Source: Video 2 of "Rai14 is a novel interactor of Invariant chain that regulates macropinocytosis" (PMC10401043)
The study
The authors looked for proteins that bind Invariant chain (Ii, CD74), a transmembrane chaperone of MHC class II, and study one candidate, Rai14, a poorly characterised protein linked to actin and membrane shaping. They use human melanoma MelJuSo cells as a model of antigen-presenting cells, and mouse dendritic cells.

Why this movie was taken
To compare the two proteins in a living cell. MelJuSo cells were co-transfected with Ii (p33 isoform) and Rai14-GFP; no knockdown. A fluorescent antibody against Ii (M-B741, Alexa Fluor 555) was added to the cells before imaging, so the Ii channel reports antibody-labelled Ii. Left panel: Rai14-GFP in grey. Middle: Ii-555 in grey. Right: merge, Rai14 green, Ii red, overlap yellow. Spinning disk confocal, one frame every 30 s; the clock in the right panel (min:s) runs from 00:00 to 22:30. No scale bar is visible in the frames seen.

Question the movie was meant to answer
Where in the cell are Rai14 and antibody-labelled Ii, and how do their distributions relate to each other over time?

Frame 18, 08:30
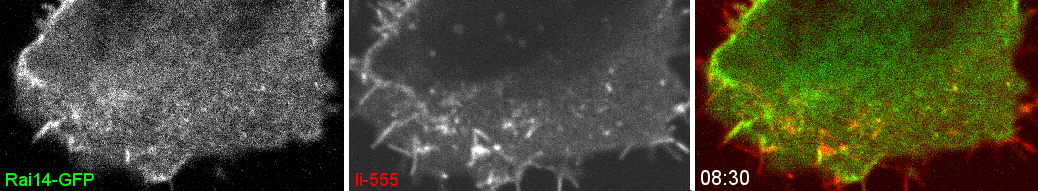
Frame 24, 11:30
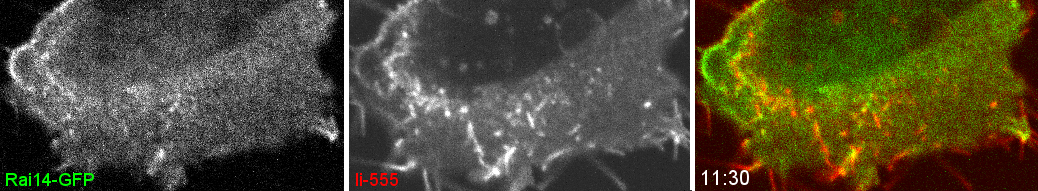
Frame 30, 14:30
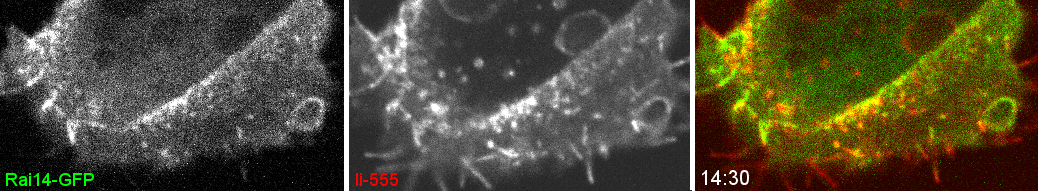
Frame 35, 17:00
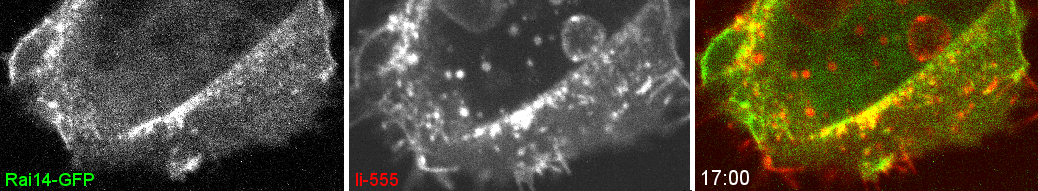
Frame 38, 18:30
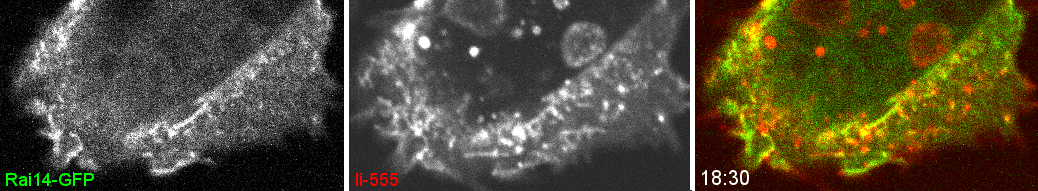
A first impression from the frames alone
Rai14 leaves some cup-like rings before Ii does, so the rings may pass through a Rai14-positive and then a Rai14-poor stage. Seen: the ring formed by 10:00 moves inward while its Rai14 fades and its Ii outline persists. The opposite-corner ring carries both at 14:00-14:30, and by 15:30 is outlined mainly by Ii. A third ring at the pointed corner keeps Rai14 until it is lost near 13:00. Known: actin and its partners usually disassemble from macropinocytic cups around or after closure. Inference: Rai14 may be a cup-stage factor shed at or after sealing, and rings that keep it may be those that reopen or collapse. The background does not describe this order. Neither sealing nor later fate is shown.

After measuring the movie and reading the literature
Whether Rai14 leaves edge rings first is unresolved
Ring-shaped folds at the edge of one living cell carry both Rai14 and labelled Invariant chain, and of three rings followed only one gives a single-frame hint that Rai14 goes first, so the order of loss cannot be settled from this movie.

Cells drink by raising membrane folds that curl into cups and may seal. The first reader proposed that Rai14 leaves such cups before the membrane protein Ii, perhaps at sealing. The decisive tests, sealing, focus and F-actin, cannot be run on one plane every 30 s.

Three rings in one cell were followed. All three carry both proteins at first. The loss was followed in two, and in both of those the two signals fall to or near background by about the same frame. The third keeps both while it shrinks.

The pointed-corner ring gives the first reader's best case. Rai14 goes 128, 97, 69, 19 over 10:00-11:30 and Ii 76, 72, 56, 29. On the side facing the cell interior, Rai14 holds near 80 to 11:00 and then drops to 20, while Ii is still 65. This speaks against my first explanation, that Rai14 merely starts brighter at the free edge. But bright Ii spots touch the ring there: without the brightest third of the Ii rim the values are 17 and 23, and a close view leaves it uncertain whether the 11:30 outline is still the same ring.

The opposite-corner ring does not match the description. At 15:30 Rai14 still covers 75% of the rim and Ii 62%. At 16:00 Rai14 is gone and Ii is only just over a location-matched threshold (11 against 10). Normalised to their start, all three rings lean towards faster Rai14 loss, but only the first has an interval excluding zero, without correction. Bleaching and rising label are unlikely: lamella levels and the left-edge ratio are without trend.

Video 3 shows one closing cup that keeps Rai14 beside MHC II for about 13 s, less than one frame here. The other three movies cannot test the claim. Late internal vesicles have Ii with no clear Rai14 rim, but the most visible one existed before these rings.

The paper shows two of these rings in Fig 1C as positive for both proteins and says they colocalise until an Ii vesicle pinches off. It does not time loss on rings, and Fig 6 shows Rai14 on Ii vesicles in dendritic cells. Loss of an actin coat from new macropinosomes is established (Phafin2).

My reading: loss within about one frame of each other, cause untested; a Rai14 lead of some tens of seconds is possible in one ring of three. If true it would be a new member of a known class.

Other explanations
1) Rai14 starts to go before Ii, at or around closure. For: A interior half (20 against 65), A bootstrap, 3 of 3 point estimates, late internal Ii vesicle with Rai14 7 against Ii 52 and 37 (frames 36, 39), known actin uncoating of new macropinosomes. Against: A's difference is one frame and nearly vanishes when bright Ii spots are dropped (17 against 23); C's Rai14 rim is complete at 15:30; Video 3 shows no loss in about 13 s; the internal vesicle was a dark hole in Rai14 at frame 20 before gaining Ii, so it is not traced from these rings. About 33%.
2) Rising Ii label or Rai14 bleaching: lamella levels flat; left-edge Rai14/Ii ratio 0.76-1.01 without trend over frames 20-34. About 4%.
3) Panel misregistration: not a cause, merge channels used and rims overlie. About 3%.
4) 'Rings that keep Rai14 are those that reopen or collapse': 1 ring (B), fate not seen; untestable here, a sub-case of 1.

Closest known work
Nearest, opened: PMC8590015 (Phafin2): new macropinosomes lose their actin and Filamin A coat after scission. Same idea of a coat leaving before the vesicle; different proteins, with closure-scale imaging. Left as new: only whether Rai14 follows this order relative to Ii, which is not established here. PMC10401043 (source, opened): same rings and proteins, no loss order. PMC8236918 (CYRI-A, opened): ordered RAC1, actin and CYRI-A on macropinocytic structures; no Rai14. PMC4179697 (review, opened): ordered GTPases and phosphoinositides around closure. PMC8355319 (lattice light-sheet, opened): some ruffles recede and others seal; volume imaging used. PMC4491822 (Ii and myosin II in dendritic cells, opened): no Rai14. PMC3614988, PMC9068211, PMC11387738 (Rai14 and actin): search hits, not opened.

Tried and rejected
Loose rim tracing strayed onto neighbouring edges, replaced in a check. Which channel draws the rim changes C at frame 32: Ii path Rai14 22/Ii 39, Rai14 path 33/31. Bootstrap for C is unusable (very wide). 'Both fade together because Rai14 starts brighter at the free edge' was tested by splitting the rim and fails for A's interior half, so my first verdict ('not supported', 'not real') is withdrawn. The internal Ii vesicle as an end stage was rejected because it predates the rings; at frames 27 and 30 its Rai14 and Ii contrasts do not differ (17/18, 19/21).

